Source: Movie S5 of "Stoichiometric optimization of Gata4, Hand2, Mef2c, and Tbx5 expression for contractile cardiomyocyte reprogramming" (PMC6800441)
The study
The authors use retroviruses to express the transcription factors Gata4 (G), Hand2 (H), Mef2c (M) and Tbx5 (T) in cultured mouse embryonic fibroblasts, to turn them into cardiomyocyte-like cells. They compare single vectors carrying the genes in different orders, linked by 2A peptides, with a three-gene vector and a mix of separate vectors.

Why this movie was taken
It is one of six movies, one per vector condition, made to examine calcium handling. Here the fibroblasts received the H-M-G-T vector (Hand2 placed first) and were filmed live 18 days after transduction on an epifluorescence microscope. They come from αMHC-Cre: Rosa26-GCaMP3 mice, so the calcium sensor GCaMP3 (green, brighter when calcium rises) is expressed where the cardiac αMHC promoter has been activated. Single panel, 40 frames; frame interval, scale and objective for this movie are not given (cells were counted with a 20X objective).

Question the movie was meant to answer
Does GCaMP3 fluorescence change over time in these cells without stimulation, and if so, in which cells and with what pattern?

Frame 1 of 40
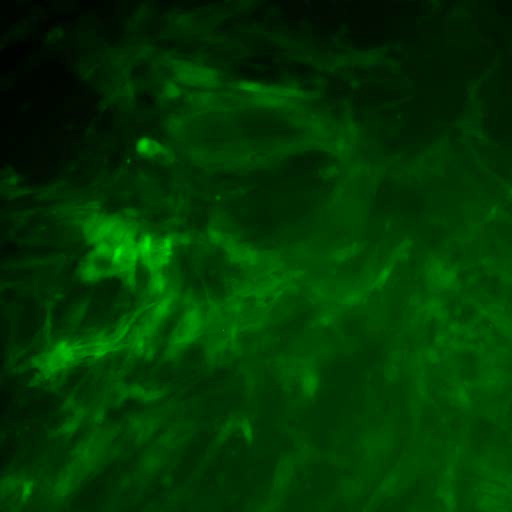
These mouse embryonic fibroblasts have carried Hand2, Mef2c, Gata4 and Tbx5 for 18 days, and the question is whether any now cycle calcium as heart cells do. In a cardiomyocyte, depolarisation opens L-type channels, the entering calcium triggers ryanodine receptors to empty the sarcoplasmic reticulum, myofilaments contract, and SERCA and Na⁺/Ca²⁺ exchange restore the resting level. A reprogrammed cell must build that machinery, plus a source of spontaneous depolarisation, to flash rhythmically without stimulation. Once αMHC-driven Cre switches on the Rosa26 reporter, GCaMP3 expression is permanent, so it marks cells that have activated this cardiac promoter at some point, not necessarily mature ones.

The culture is a crowded, uneven layer with a wide range of GCaMP3 signal. A compact group of cells is brightest; below it, a spread cell sends out long, parallel fibres, perhaps stress fibres or immature myofibrils, with no clear cross-striations. A small rounded cell is also bright, while elongated neighbours and much of the surrounding layer are dim, partly out-of-focus haze. One frame cannot separate high calcium from more sensor or thicker cells, so this is only a baseline: cells that brighten and dim repeatedly would reveal active calcium handling.

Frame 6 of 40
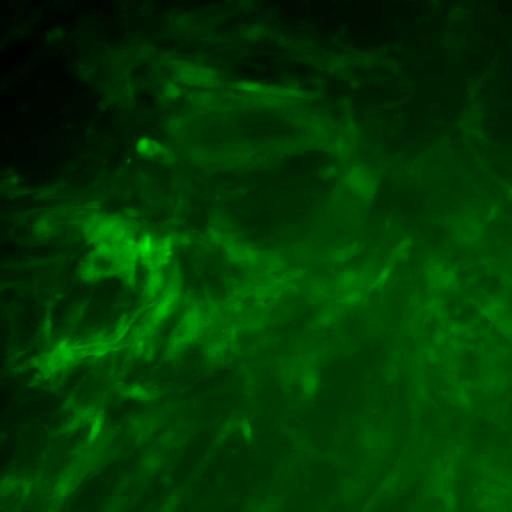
Individual cells are now raising and lowering cytosolic calcium without stimulation, each on its own schedule. GCaMP3 changes sharply while the cell outlines stay put, so new sensor expression or movement is unlikely. One cell within the compact group flares at frame 4 and is back down by frame 5; a rounded cell below the fibre-rich cell flashes only at frame 5, and a narrow spot across the fibre-rich cell's processes only at frame 2. A small spindle cell nearby brightens at frame 2, dims at 3 and brightens again at 4, showing repeated release and clearance. A cell farther right instead rises by frame 2 and stays raised to frame 6, suggesting slower clearance, or repeated firing that the sampling misses.

Neighbours mostly do not fire together, so gap-junction coupling is probably weak or patchy. Spontaneous ryanodine-receptor release or pacemaker-like depolarisation could drive this, but so could IP₃-mediated store release. The small rounded bright cell shows no transient, so its brightness alone does not indicate cycling. No clear contraction accompanies the transients.

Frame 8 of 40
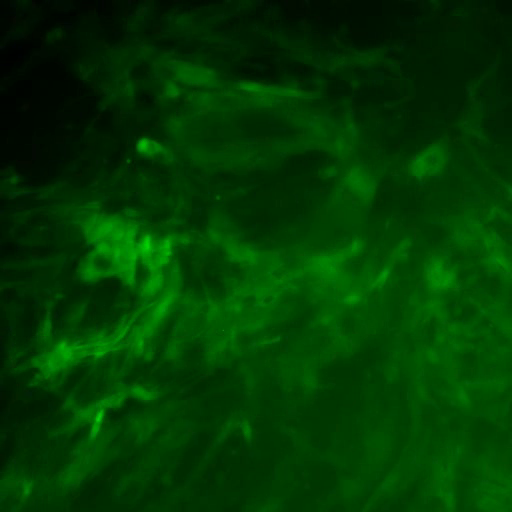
Spontaneous calcium release is recruiting more cells, still one by one. Toward the right of the layer, a cell that showed only a faint rise at frame 3 lights up across its whole cytoplasm at frame 8, around a dark nucleus, as expected for a sensor largely kept out of nuclei (PMC4244806). It must already have held GCaMP3 at low resting calcium, so dim areas of the culture can contain αMHC-activated cells too.

Clearance differs between cells. A cell at the upper edge flashes only at frame 7, and the small spot along the fibre-rich cell's processes fires there again, as it did at 2, whereas a spread cell beside the compact group fades stepwise from frame 6 to 8, perhaps through slower SERCA or Na⁺/Ca²⁺ exchange. A broad central patch brightens at frame 7; by 8 the raised signal extends along a process, possibly a spreading wave or a neighbour firing. An elongated cell below the fibre-rich cell also rises at 8. This scatter again argues against a shared pacemaker; no clear contraction is visible.

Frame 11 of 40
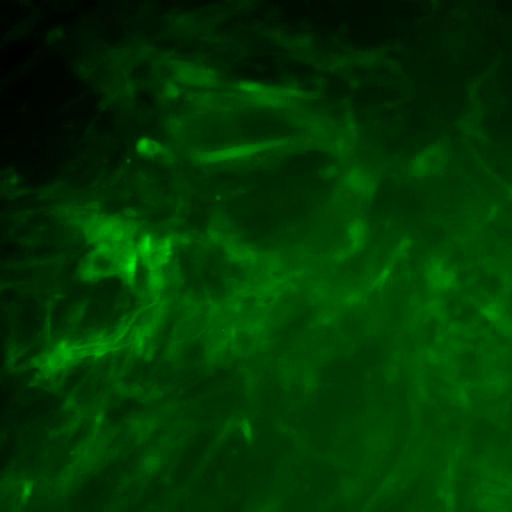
Calcium cycling stays asynchronous, and one cell now appears to fire again. The cell with the dark nucleus toward the right is back near baseline at frames 9 and 10, then brightens weakly at 11. This is probably a new transient caught while rising or falling, though the few events so far do not establish a rhythm. A long spindle cell beside the small rounded bright cell switches from nearly invisible to bright along its length at frame 11, so its calcium rises throughout the cell within one frame interval. At the lower-left margin a cell fills with signal only at frame 10, just as a small bright cell beside it completes a slow climb begun at 8; it was last this bright at the start.

Recovery is slower elsewhere: the elongated cell below the fibre-rich cell fades over frames 9 to 11, and a strand beside the compact group stays raised through 9 before dropping at 10. The central patch also fades while signal persists and strengthens at the far end of its process, which fits a travelling calcium wave but also a neighbour firing later. Such varied decay probably reflects uneven SERCA and Na⁺/Ca²⁺ exchange, as expected if cells are unequally reprogrammed. No coordinated contraction is evident.

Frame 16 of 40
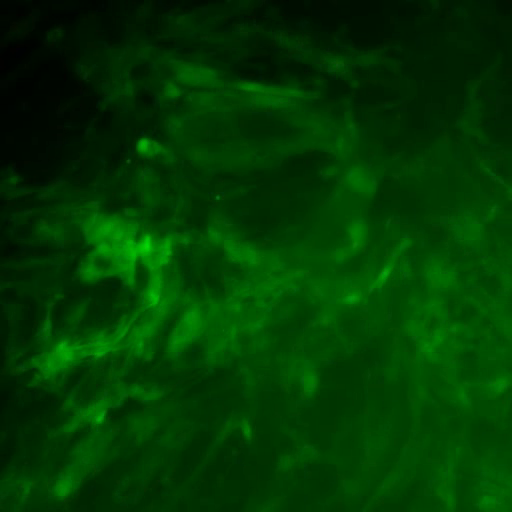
Several cells now fire repeatedly, so they can reset their calcium and release it again without stimulation. An oval cell beside the strand below the compact group brightens throughout at frame 12, is near baseline from 13 to 15, then brightens again at 16. An irregular cell below the fibre-rich cell also brightens at 12 and is rising again at 16, but its partial signal in between and only two matches make coupling a guess.

Event duration still varies. The long spindle cell bright at 11 is dark by 12, and the spot on the fibre-rich cell's processes lights only at 13, its third flash after 2 and 7, perhaps a local release or an overlying cell. A bright streak in the compact group instead persists through 14 before dropping at 15, and a broad band below the group stays raised over 12 and 13. The short events show effective clearance, probably by SERCA and Na⁺/Ca²⁺ exchange; the longer ones could be sustained release or repeated firing. There is still no culture-wide beat or clear contraction.

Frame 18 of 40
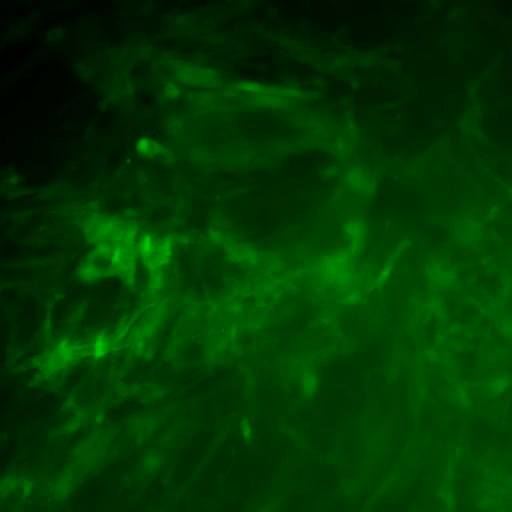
Calcium release and clearance now run out of step even between adjacent cells, which weakens the coupling guess from frame 16. The oval cell is back near baseline at 17, just as the irregular cell below the fibre-rich cell brightens further along its length to its peak; that cell has largely cleared by 18. A band beside the strand below the compact group likewise rises at 17 and fades at 18.

At 18 a narrow zone across the fibre-rich cell's processes flares while the rest of that cell stays steady. Similar flashes at 2, 7 and 13 put five or six frames between events and suggest a recurrent source, either confined store release or a small overlying cell. A short streak in the compact group also lights at 18. Toward the right, a slender cell dims at 17 and recovers at 18, while the broad central patch beside it, last active at 7, builds over both frames, probably through slower release or overlapping events. No clear contraction accompanies any of this.

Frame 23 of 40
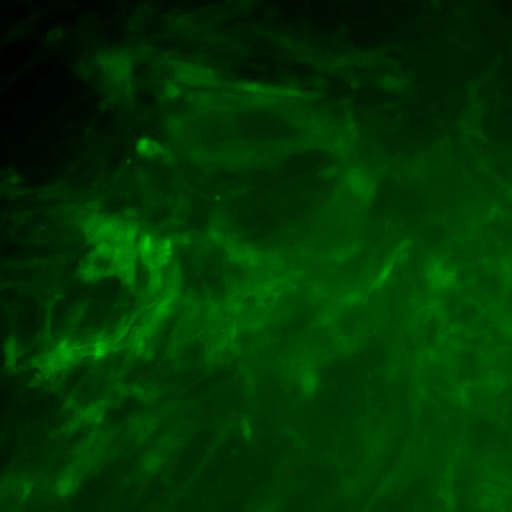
Calcium release is still largely cell-autonomous, but two sources now look close to rhythmic. The spot across the fibre-rich cell's processes drops after 18 and brightens again at 23; with its flashes at 2, 7, 13 and 18, that is one event every five or six frames. This is probably a local pacemaker-like release or a small overlying cell, although sparse sampling could hide extra beats. The small cell at the lower-left margin instead swells slowly to a second peak at 20 to 21, ten frames after its peak at 10, and takes several frames to recover.

The strand beside the compact group flares along its length at 20, together with the cell it adjoins at the right of the group; both are near baseline at 21, and the strand alone rises more weakly at 23. The fast fall shows effective clearance; the weaker event could reflect partial store refilling, or a peak missed between frames. The central patch and its process instead fade through 19 and are gone by 20.

Other cells fire in scattered order: the spindle cell below the fibre-rich cell at 20, the cell with a dark nucleus toward the right at 21, and cells at the upper and left margins from 22 to 23. No shared beat or clear contraction appears.

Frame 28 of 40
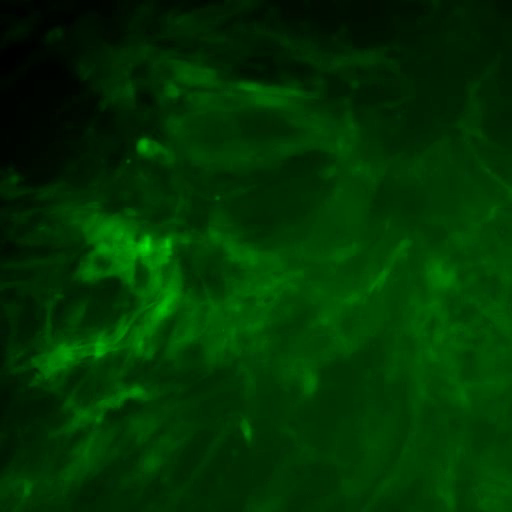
The recurrent source on the fibre-rich cell's processes keeps discharging and recovering. It is near baseline at 25 and 26, flares at 27 and is already fading at 28. With events at 2, 7, 13, 18, 23 and 27, the intervals are five, six, five, five and four frames, which strengthens the case for a pacemaker-like oscillator, though it may still be a small overlying cell.

Elsewhere calcium seems to spread within cells. The irregular cell below is raised at both ends from 25 to 27 while its middle stays dim, and the middle fills only at 28, perhaps as local release recruits neighbouring stores; two overlapping cells could look the same. A patch near the middle of the layer has held a raised plateau since frame 2; at 26 its signal spreads along a process, and by 27 both collapse to about their starting level. The long plateau probably reflects sustained elevation or unresolved firing, and its abrupt end shows that this cell can still clear calcium.

A compact-group cell builds at 25, peaks at 26 and clears by 27; the oval cell fires at 26, while the adjacent strand rises weakly at 25 and strongly at 28. These neighbours remain unsynchronised, with no clear contraction.

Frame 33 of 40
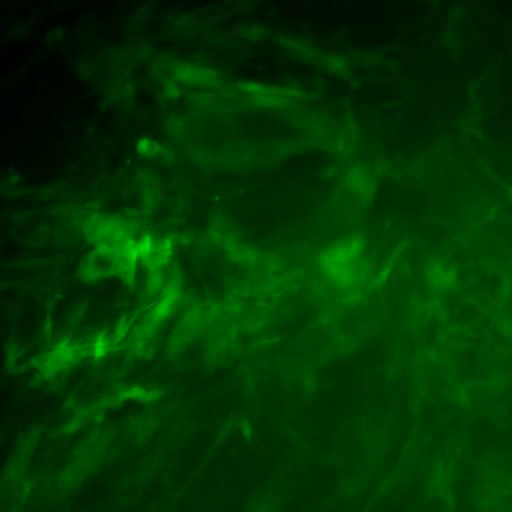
Calcium release remains spontaneous and mostly local, but frame 33 is the busiest so far, with about 30% of the active sites rising together. The broad central cell that fired at 7 and 17 to 18, near baseline since 27, fills with GCaMP3 signal at 33, so its calcium rises throughout the cytoplasm within one frame interval. An elongated cell near the upper edge, the strand beside the compact group and the irregular cell also brighten, and the oval cell rises modestly. This is slightly more overlap than independent cells should give, so weak coupling or a shared influence is possible, though most of the culture does not join.

The source on the fibre-rich cell's processes is quiet from 29 to 32 and flares again at 33, its gaps still four to six frames. A spot where the compact group meets those processes fires at 30 and has cleared by 32. The small cell at the lower-left margin peaks at 30, again ten frames after its last peak, and the mid-layer patch that collapsed at 27 climbs gradually back toward its plateau.

A small cell in the lower middle dims at 29, is bright at 30 and 31, then falls at 32, showing rapid clearance and renewed release. No clear contraction accompanies these events.

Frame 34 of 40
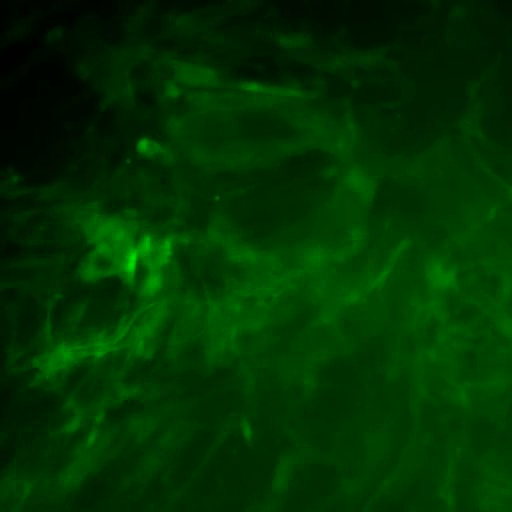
Cells that released calcium at frame 33 have mostly cleared it by 34, so the coincidence passes without becoming a sustained culture-wide wave. The centre of the broad cell right of the middle drops to near baseline in one frame interval, but its far edge and its process stay raised. The same outward order followed its events at 7 and 18, which favours a calcium wave travelling within one cell. The strand beside the compact group, the oval cell, the irregular cell below the fibre-rich cell and the recurrent source on its processes also fall. The small rounded cell and the open background barely change, so dimmer illumination is not the cause. Such clearance implies effective removal, probably by SERCA and Na⁺/Ca²⁺ exchange.

Other cells fire as these recover. A streak within the compact group rises just as the adjacent strand drops, so those two are out of step. A cell near the lower margin brightens along a curved band, and near the upper edge a short patch lights while the elongated cell beside it fades. The slender cell toward the right eases back after a small rise at 33. No clear contraction accompanies these changes.

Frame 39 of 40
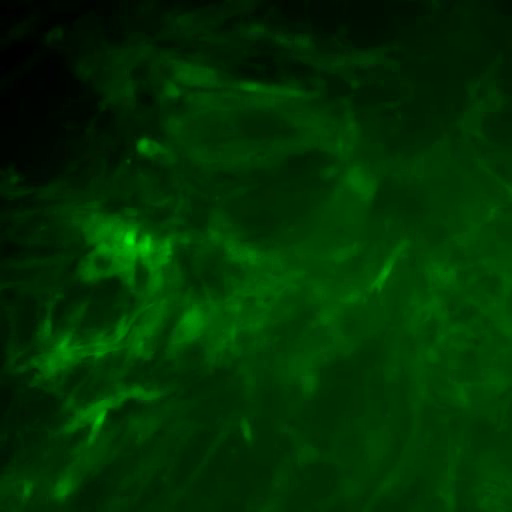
The source on the fibre-rich cell's processes discharges again at frame 38, five frames after 33, and is largely cleared by 39. Its gaps have now stayed between four and six frames since 2, which favours a recurrent oscillator, though probably not a precise pacemaker.

The irregular cell below brightens at one end at 35, falls by 37, then rises along its length at 39. The small spindle cell touching it peaks at both 35 and 39. The two are unlikely to be one cell, because the spindle cell fired at 14 with little response from its neighbour and stayed dim at 28 and 33 when the irregular cell lit; any coupling between them must be intermittent.

The oval cell brightens weakly at 36 and strongly at 39, and the long spindle cell that flashed at 11 flashes again at 37, much later than most repeats.

Clearance still differs: a streak in the compact group fades stepwise from 35 to 38 before a neighbouring patch flares at 39, while the cell with a dark nucleus toward the right flashes only at 38. A lower-left cell stays raised from 36 to 39. No shared beat or clear contraction appears.

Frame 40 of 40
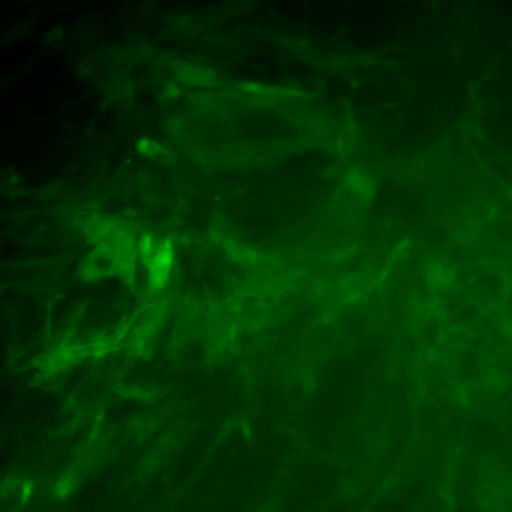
Calcium clearance and release remain cell-by-cell to the end of the movie. The oval cell, strongly raised at 39, returns to near baseline by 40, while the cell at the right side of the compact group, last active at 20, fills again with GCaMP3 signal. The adjacent patch that flared at 39 falls, so even touching cells are in different phases. The small cell at the lower-left margin is climbing again, ten frames after its peak at 30. With peaks at 10 and 20 as well, it is the most regular oscillator in the field, although a faster rhythm caught at sparse intervals could look the same.

The irregular cell below the fibre-rich cell and its touching spindle cell drop together, but one shared fall cannot outweigh the times they fired apart; the irregular cell's far end keeps some signal, probably because clearance is uneven or that end is a second cell. The slender cell toward the right also dims along most of its length while one end stays raised.

Across the movie, many αMHC-activated cells cycle calcium without stimulation, some repeatedly, but no culture-wide beat or clear contraction emerges. This suggests partial, uneven reprogramming, although calcium signals alone cannot prove cardiomyocyte maturity.

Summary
Fibroblasts given Hand2, Mef2c, Gata4 and Tbx5 had, by day 18, become a patchy population in which many αMHC-activated cells release and clear calcium spontaneously. In cardiomyocytes, L-type channel entry triggers ryanodine-receptor release, and SERCA and Na⁺/Ca²⁺ exchange restore rest. The movie shows the cytosolic calcium changes but not which channels or pumps cause them.

Single cells flashed from the first frames (2 to 5), and cells dim at rest joined, such as the one with a dark nucleus (faintly at 3, clearly at 8) and a long spindle cell at 11 and 37. Some fired repeatedly: the oval cell at 12, 16, 26, 36 and 39, a source on the fibre-rich cell's processes at 2, 7, 13, 18, 23, 27, 33 and 38, and a small lower-left cell every ten frames. Some events cleared within one frame, as in the long spindle cell; a mid-layer patch instead stayed raised from 2 to 26, collapsed at 27 and recovered gradually. About 30% of active sites rose together at 33, then mostly fell by 34. No culture-wide beat or clear contraction appeared, so reprogramming was probably partial and uneven.

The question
The movie answers clearly that GCaMP3 fluorescence changes without stimulation, and partly what the pattern is. Scattered cells flash individually, including dim ones (8, 11) and members of the compact group (4, 20, 26, 39, 40), while the small rounded cell only fades smoothly, probably by bleaching, and the fibre-rich cell body shows no large transient. Neighbours are often out of phase but not always: the oval cell and adjacent strand rise together at 12 and 33, yet separately at 20, 28 and 39. Overall, firing is only slightly more coincident than chance, mainly because of frame 33. One source recurs every four to six frames (2 to 38) and another every ten (10, 20, 30, and rising again at 40). Because the frame interval is unknown and sampling may miss beats, rates in seconds, true durations and regularity remain open. This movie alone cannot compare vectors or prove that the transients are cardiac.

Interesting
The recurrent source on the fibre-rich cell's processes fires eight times while the cell body shows no matching flash. It could be a confined release site or a small overlying pacemaker-like cell. The lower-left cell is slower and more regular, though sparse sampling could disguise a faster rhythm. I am confident of the recurrence, not of its origin or true rate. Faster confocal imaging with a membrane marker would locate the sources; ryanodine-receptor, IP₃-receptor and pacemaker-current blockers would test their mechanism.

Sensor brightness does not predict cycling: some bright cells stay steady while nearly invisible ones flash. Activating αMHC may therefore not ensure calcium handling. I am confident of the mismatch, less of its cause, since steady cells could be damaged or slow. Caffeine would test their stores, followed by staining the same cells for ryanodine receptor and SERCA.

Calcium may travel within cells more readily than between them. In the broad central cell, signal fills the centre and then persists at its edge and process, in that order after 7, 18 and 33, which fits a wave inside one cell. The touching irregular and spindle cells, by contrast, coincide at 17, 20 and 39 but fire apart at 14, 28 and 33, so coupling is at most patchy; confidence is moderate. Connexin-43 staining, dye transfer and a gap-junction blocker during longer recordings would test it.

